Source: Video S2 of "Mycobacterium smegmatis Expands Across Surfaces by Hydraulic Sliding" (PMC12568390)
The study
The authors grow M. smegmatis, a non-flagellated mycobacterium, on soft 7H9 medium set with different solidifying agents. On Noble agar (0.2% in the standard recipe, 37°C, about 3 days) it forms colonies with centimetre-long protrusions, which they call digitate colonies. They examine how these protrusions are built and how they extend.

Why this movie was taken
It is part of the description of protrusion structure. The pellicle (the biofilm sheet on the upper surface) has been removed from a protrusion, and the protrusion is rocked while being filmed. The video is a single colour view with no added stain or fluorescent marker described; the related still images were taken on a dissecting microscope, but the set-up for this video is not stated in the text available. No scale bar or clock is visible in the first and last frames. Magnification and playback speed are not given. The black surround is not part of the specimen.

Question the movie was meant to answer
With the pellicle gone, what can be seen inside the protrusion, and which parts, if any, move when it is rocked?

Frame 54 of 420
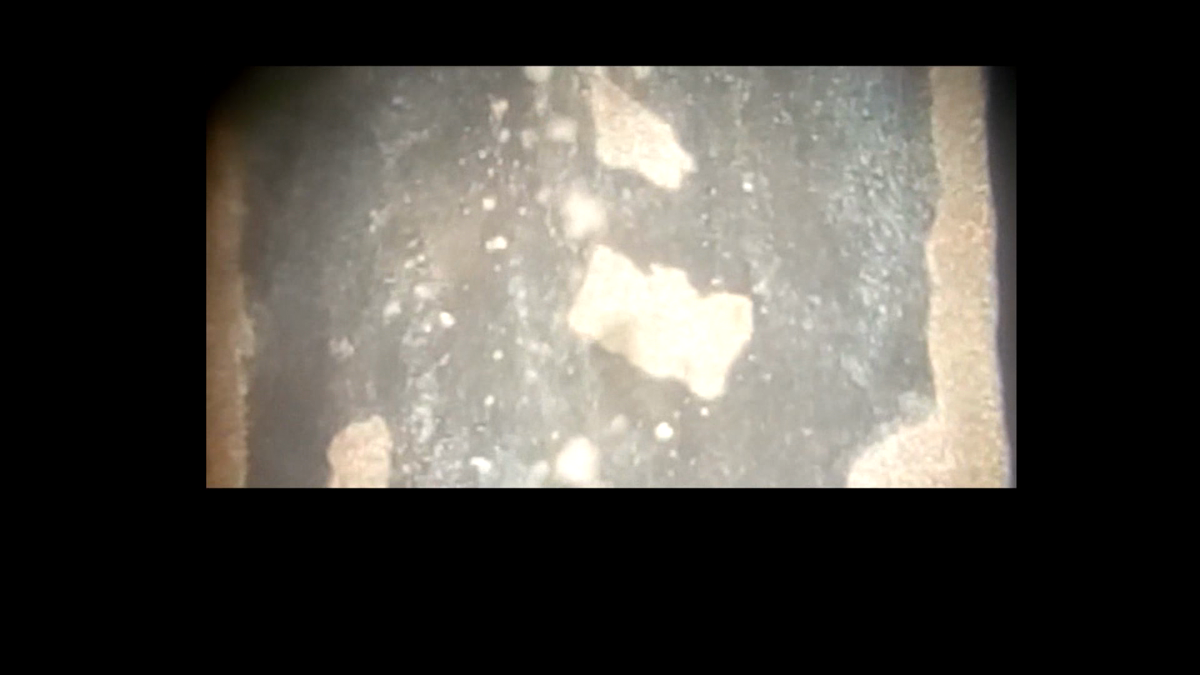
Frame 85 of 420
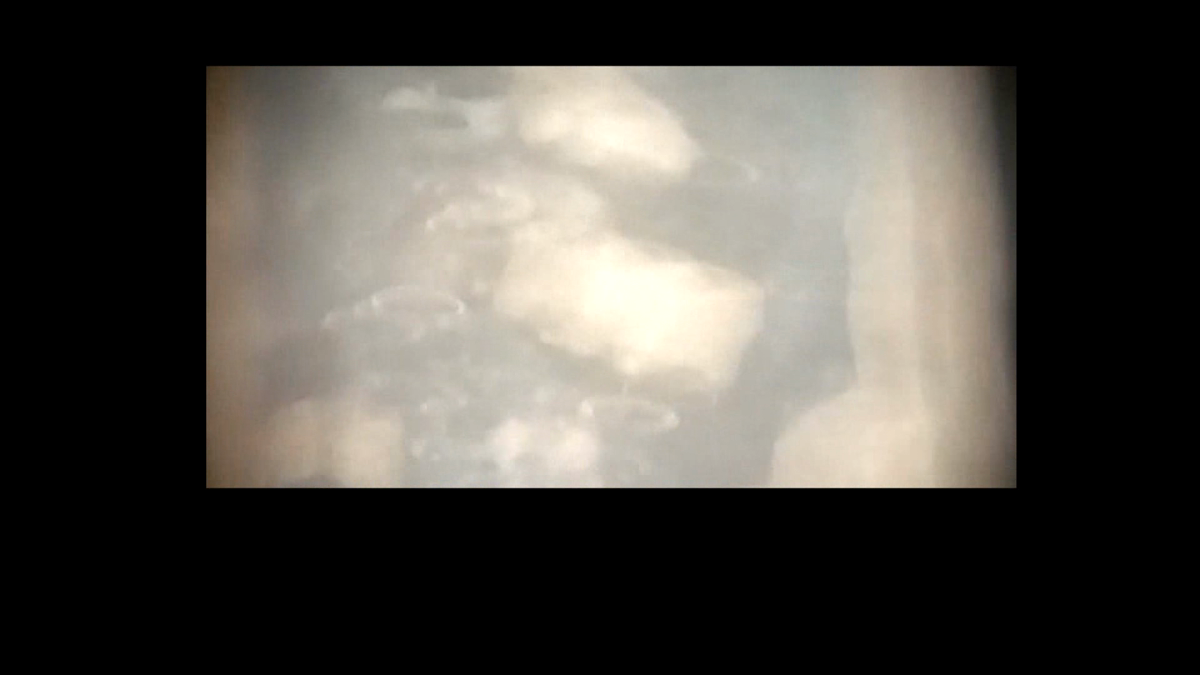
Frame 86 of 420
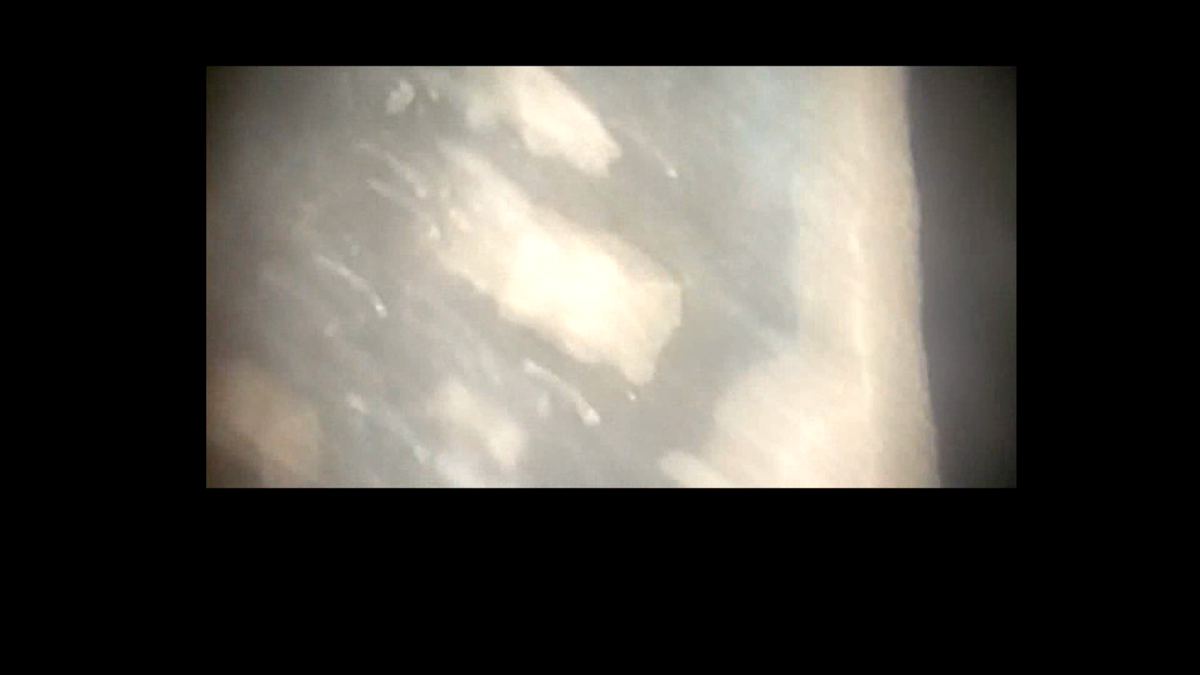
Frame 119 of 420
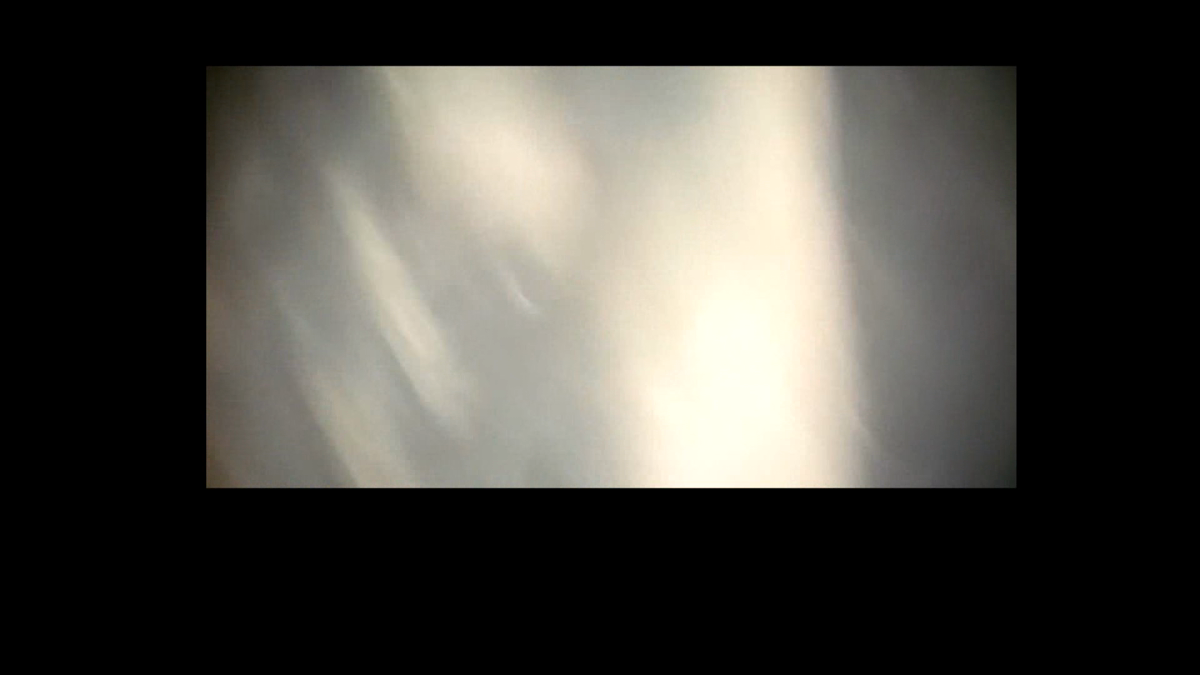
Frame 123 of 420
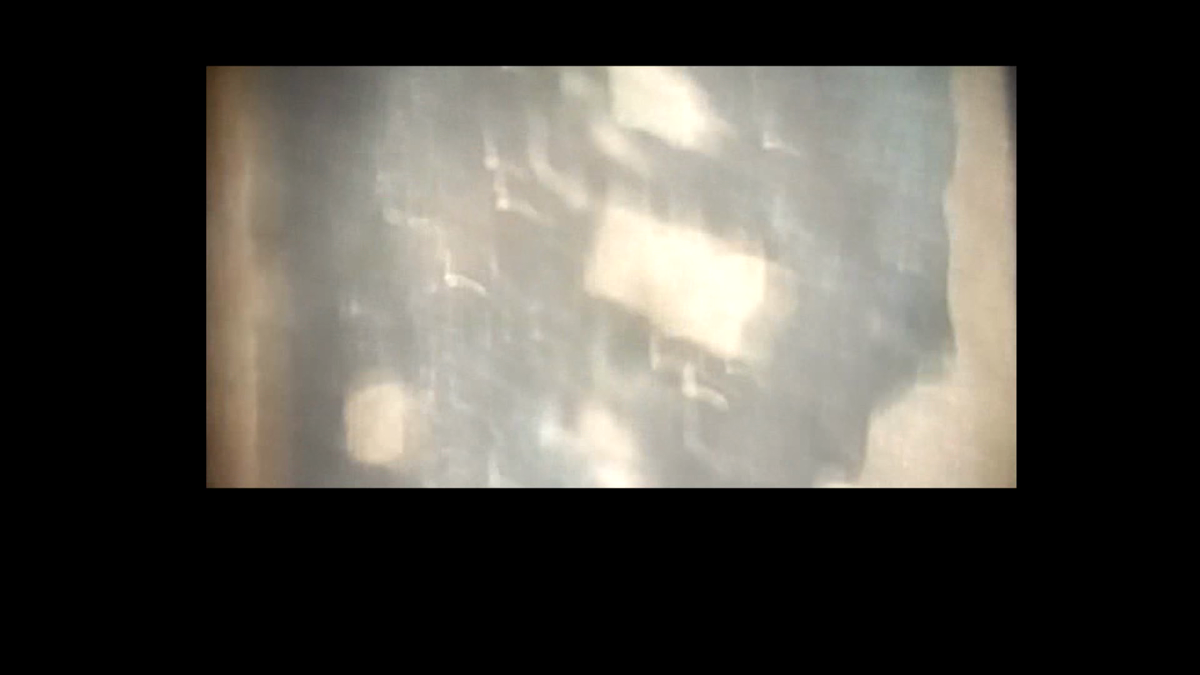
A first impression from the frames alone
A mobile suspension lies over a stationary floor inside the protrusion. Seen: fine specks and some clumps travel lengthwise while walls, flakes, floor grain and most large pieces keep their spacing. The flow changes direction between swings, slows between pushes and is not detectable beside the walls. Inference: the protrusion is a roofed, fluid-holding channel of cells, not a solid biofilm finger. Established: the organism has no flagella, so a fluid core offers a passive transport route that sliding on a surface does not by itself describe. It is not shown that the specks are living cells, or that the floor is cells rather than agar.

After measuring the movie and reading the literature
Liquid sloshes over a fixed colony floor
When one peeled finger of a Mycobacterium smegmatis colony is rocked, small clumps flow back and forth along its middle while the walls, the large flakes and a grainy floor stay put, which is what the authors filmed it to show.

The first reader saw specks and clumps travelling lengthwise in a peeled Mycobacterium smegmatis protrusion while walls, flakes and floor grain stayed fixed, and inferred a roofed, fluid-holding channel. Both parts hold, and both are already in the source paper. What cannot be settled here is whether the floor is cells or agar; there is also no scale, no clock, and only one peeled specimen.

The movie has repeated frames, a blackout, a white-out and blur during swings, so I measured sharp stretches locked to a large flake. Kymographs show slanted tracks of moving specks beside flat tracks of immobile grain in the same narrow columns. Each of three flow windows is one-directional: 27 tracks up against 1 down, then 60 down against 2 up, then 134 down against 4 up. Beside the right wall 0 of 75, 0 of 142 and 4 of 233 tracks move, and the walls keep their place relative to the flakes. The mobile zone is about the middle 40-45% of the trough. After a tilt the specks slow towards rest: 27 of 39 fitted tracks have a time constant of 17-25.5 frames, 9 are longer and 3 shorter. Mid-channel movers fall from 73 of 257 tracks to 4 of 142. A resting stretch shows only registration jumps.

The main worry was that peeling made the liquid. Video S1, with the roof on, answers it. Central aggregates moved down in 31 of 143 and 59 of 304 block steps, reversed to 30 up of 112, and were still when held (2 of 438). Outer strips moved in only 2-3 steps per rocked window. A first test on fine grain was nearly blank because static pellicle grain dominates it. The paper adds phenol red flowing through an unpeeled core.

The paper states, citing this video, that a fixed layer of bacteria was seen below the mobile liquid suspension, and the legend says the suspension moves backwards and forwards over the bottom layer. Figures 1d-e, 4d and 5 illustrate it. The supplementary SEM image could not be displayed, only its legend. The nearest independent case I opened is the surfactant-driven open canals of non-flagellated Pseudomonas aeruginosa.

What is added is descriptive: counts, width of the mobile band, and decay. Why flow is central is inference from the drawn V-shaped cleft, untested. The finding is real, correctly read and already reported, so it scores low.

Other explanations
1. Stage drift or camera motion: rejected; motion survives registration with static grain in the same columns. About 1%.
2. Surface glints shifting with tilt: specks travel up to 90 px on exponential paths while static neighbours do not; aggregates move under an intact roof too. About 1%.
3. Liquid created by peeling or syneresis: Video S1 moves in 3 of 3 rocked windows before peeling, and phenol red ran through an unpeeled core (Fig. 1e). Some added liquid after peeling cannot be excluded. About 2% as the main source.
4. Floor is bare agar grain rather than cells: not decidable here. About 15%.
5. Active motility: reversals and decay are shared by the moving specks and the bacterium is non-flagellated (established). Below 1%.

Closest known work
PMC12568390 (opened, the source): same movie, same conclusion. Left as new: only the counts, the mobile width and the decay time in frames.
PMC9633063 (opened in passages), the nearest independent paper: P. aeruginosa canals, centimetre-long fluid channels in non-flagellated colonies, flow fastest at the centre. Differs: open, about 5-10 µm high, self-driven by surfactant gradients, not roofed or rocked.
PMC6470179 (abstract only): fluid flow around colonies driven by flagellated swimmers.
Bartling et al. 2018 (Roseobacter liquid-filled channels) is cited by the source; not found in the search, not read.

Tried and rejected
Frames 211-231 as a further flow window: only registration/refocus jumps. Fine-grain block matching in Video S1: too weak, replaced by brown-aggregate matching. My earlier by-eye shift of 50-100 px in Video S1 is withdrawn in favour of the block counts. The claim that decay constants are mostly uniform is narrowed: 12 of 39 fall outside the range. Fast and slow tracks in one column hint at vertical shear, but depth cannot be assigned. S3 and S4 are unrocked and were not quantified.

